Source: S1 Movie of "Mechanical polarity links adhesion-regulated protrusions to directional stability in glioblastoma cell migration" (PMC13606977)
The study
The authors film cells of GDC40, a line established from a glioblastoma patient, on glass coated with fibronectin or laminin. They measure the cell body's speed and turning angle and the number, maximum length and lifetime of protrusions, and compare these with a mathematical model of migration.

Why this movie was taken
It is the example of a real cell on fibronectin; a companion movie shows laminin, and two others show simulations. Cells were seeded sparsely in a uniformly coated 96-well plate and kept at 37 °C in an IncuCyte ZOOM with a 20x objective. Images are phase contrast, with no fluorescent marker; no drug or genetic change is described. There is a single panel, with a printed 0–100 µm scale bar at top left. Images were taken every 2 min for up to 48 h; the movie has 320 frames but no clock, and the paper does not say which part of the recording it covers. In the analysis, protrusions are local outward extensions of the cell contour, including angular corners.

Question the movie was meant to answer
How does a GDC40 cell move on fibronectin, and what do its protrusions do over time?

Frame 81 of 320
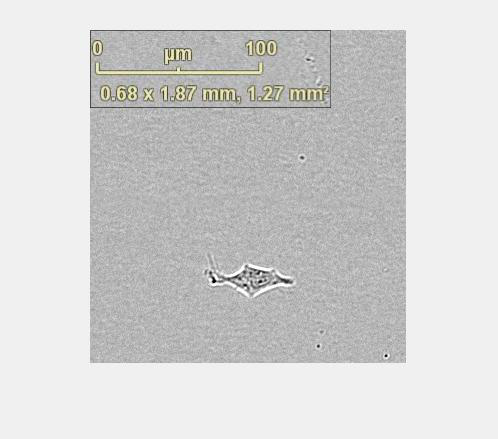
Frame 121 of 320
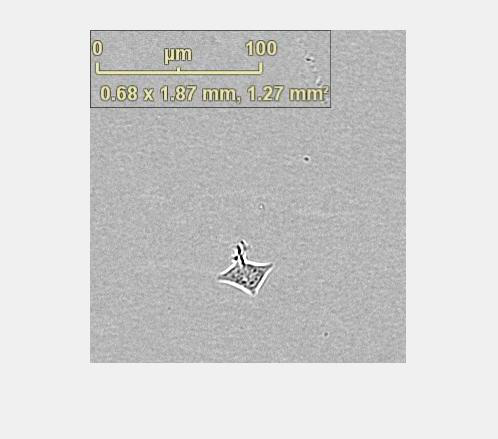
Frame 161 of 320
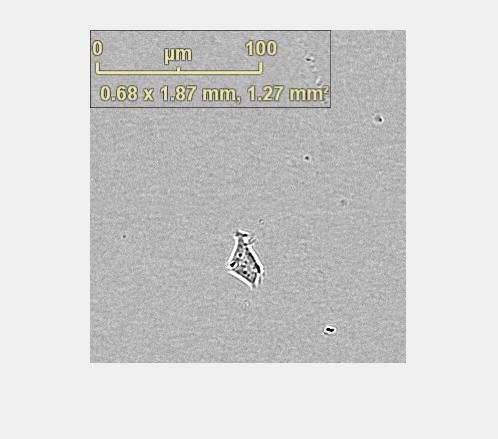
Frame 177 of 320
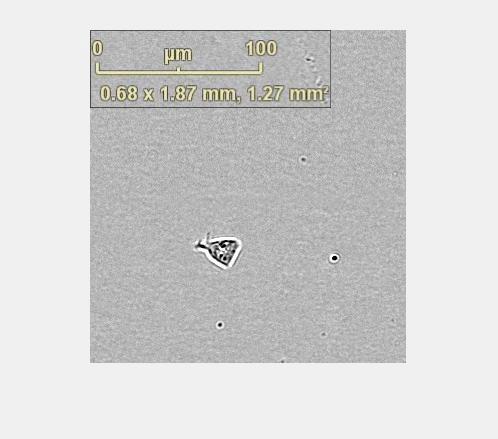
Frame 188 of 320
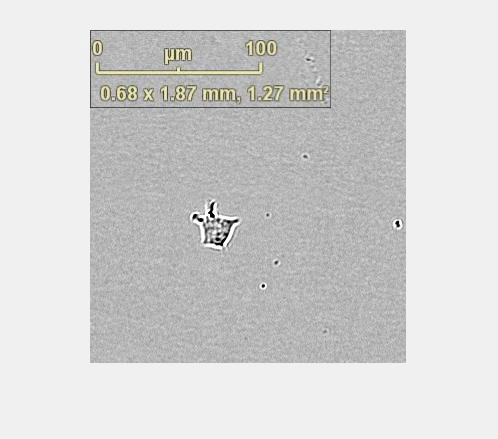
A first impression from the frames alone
One anchor seems to tether the cell for about 3 h, and its release coincides with the start of net travel. Seen: in nearly every sampled frame from about 64 to 165, the same side of the cell ends in a corner at almost the same spot on the substrate. It slides only about 6 µm in total, slowly and in the direction the cell later leaves. Axes, probes and body shape are replaced many times around it. By frame 174 it has withdrawn, and the body then leaves on the side away from it. The notes recorded this anchor interval by interval, but together the intervals suggest one adhesion site lasting over 3 h, against 4-15 min for most protrusions. Inference: the early wandering may be pivoting on a tether rather than a weakly polarised state, so the later switch need not require a polarity memory. A few such outlier sites could dominate speed statistics and would be missed by a mean protrusion lifetime. The slow slide suggests a site that yields under load or is renewed locally.

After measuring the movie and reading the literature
One corner holds the cell for hours
In one film of one glioblastoma cell on fibronectin, one corner stayed on almost the same spot for about 3.7 hours while other protrusions came and went; net travel roughly tripled around the time it let go, but the body had begun to move first and the cell was already slow before that corner existed.

A crawling cell needs to grip and to let go. The first reader proposed that one corner held this glioblastoma cell for hours and that its failure started travel. The corner is real; that its release was the trigger is not shown. Everything here is one corner, one release, one cell.

I viewed every frame of the interval. The corner starts as a thin downward probe at frames 50-53 and keeps its place until 167, about 3.7 hours. The tip slides about 6 µm, while a settled speck stays within about 0.2 px in y. Ruffles and a broad base cover the tip at 69-79, so one place persists but one adhesion cannot be claimed. Its automatic run, 61 frames against 44 for the next, exceeds randomly rotated corners with a 6 px radius but not with 8 px; the visual record carries the claim.

Release did coincide with more travel. Net rate was 4.8-13 µm/h in all eight 20-frame bins before frame 161 and 24-50 in seven of eight after. The body was also confined during the hold more tightly than reshuffled steps predict (P 0.005-0.03, window chosen afterwards).

The two causal tests available go against a simple tether. Order: 44% of the 18.6 µm step was complete by frame 166, before the tip moved; 84% was done by 169. The body had already crept 13.4 µm upwards over frames 100-160, and new left protrusions precede the snap. Pivoting: motion about the corner is as large radially as tangentially. In addition, the cell was slow before this corner existed (8-13 µm/h), and another corner held at the same time. The best account is that the corner became a loaded rear which the advancing front helped to detach. Load and mechanism are inferred. Four later retractions chosen by eye have larger shifts than random late frames (P 0.013), weak support for ordinary stepwise movement. Laminin could not be scored, and no second fibronectin cell is available.

The source paper does not report the anchor. Its fibronectin lifetime histogram ends at 60 minutes (Fig A), box plots omit outliers, and protrusions are matched relative to the body (Fig J). The main figures were not available as images. The nearest paper opened, PMC12848116, describes trapping by long-lived adhesions and steps on their failure in cancer cells on gels. What is left as new is one long, substrate-fixed example on fibronectin-coated glass. Substrate-fixed tracking in the authors' other fibronectin cells, with an adhesion marker or laser cut, would decide whether such anchors matter.

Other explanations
Causal orders (sum to 100%):
1. Front first, release a consequence: about 55%. For: 44% of the step before tip movement, earlier creep, left protrusions first. Against: most displacement accompanies the release.
2. Balance of several corners, this one a bystander or one of many: about 27%. For: 4.1 contour vertices per frame, left corner around 77-127, slow travel before this corner formed. Against: it outlasts all others and confinement is strongest with it.
3. Release first, the original reading: about 18%. For: timing of the change in net rate. Against: order, no pivot, slow before.
Separate questions: the contact may have been renewed locally (ruffles 69-79); about 40%, cannot be tested without a marker. Drift, repeated frames or overlay as cause: excluded for the corner.

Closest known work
Nearest: PMC12848116 (opened): cancer cells on viscoelastic gels alternate trapping with balanced adhesions and steps after clutch failure at one end; rare long-lived adhesions give long-tailed trapping. Same: trap, failure, step. Left as new: one substrate-fixed corner followed for about 3.7 h on fibronectin-coated glass in a patient-derived glioblastoma cell, with part of the step preceding release. 
PMC5458120 (passages opened): motor-clutch simulator compared with U251 glioma; opposing modules and stochastic bond breakage. Same mechanism class; no single long anchor in the passages read.
PMC5863766 (passages opened): Dictyostelium starts migration front first or rear first depending on the cue. Same question of order; different cell and cue.
PMC7490296 (abstract seen only): saltatory neuronal steps.

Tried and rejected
Legend specks as drift reference: frozen overlay. Nearest-vertex tracker lost the corner after two frames; Hungarian linking fragmented it; projection tracker missed most frames before 107; replaced by complete visual sheets and a lowest-interior-point tracker. Pivot test negative. Occupancy null passes at 6 px and fails at 8 px. Laminin occupancy discarded because the tracker switched cells. Release as trigger: 44% of the step precedes tip movement. Shift after later retractions: exceeds random late frames (P 0.013), but the events were chosen by eye.

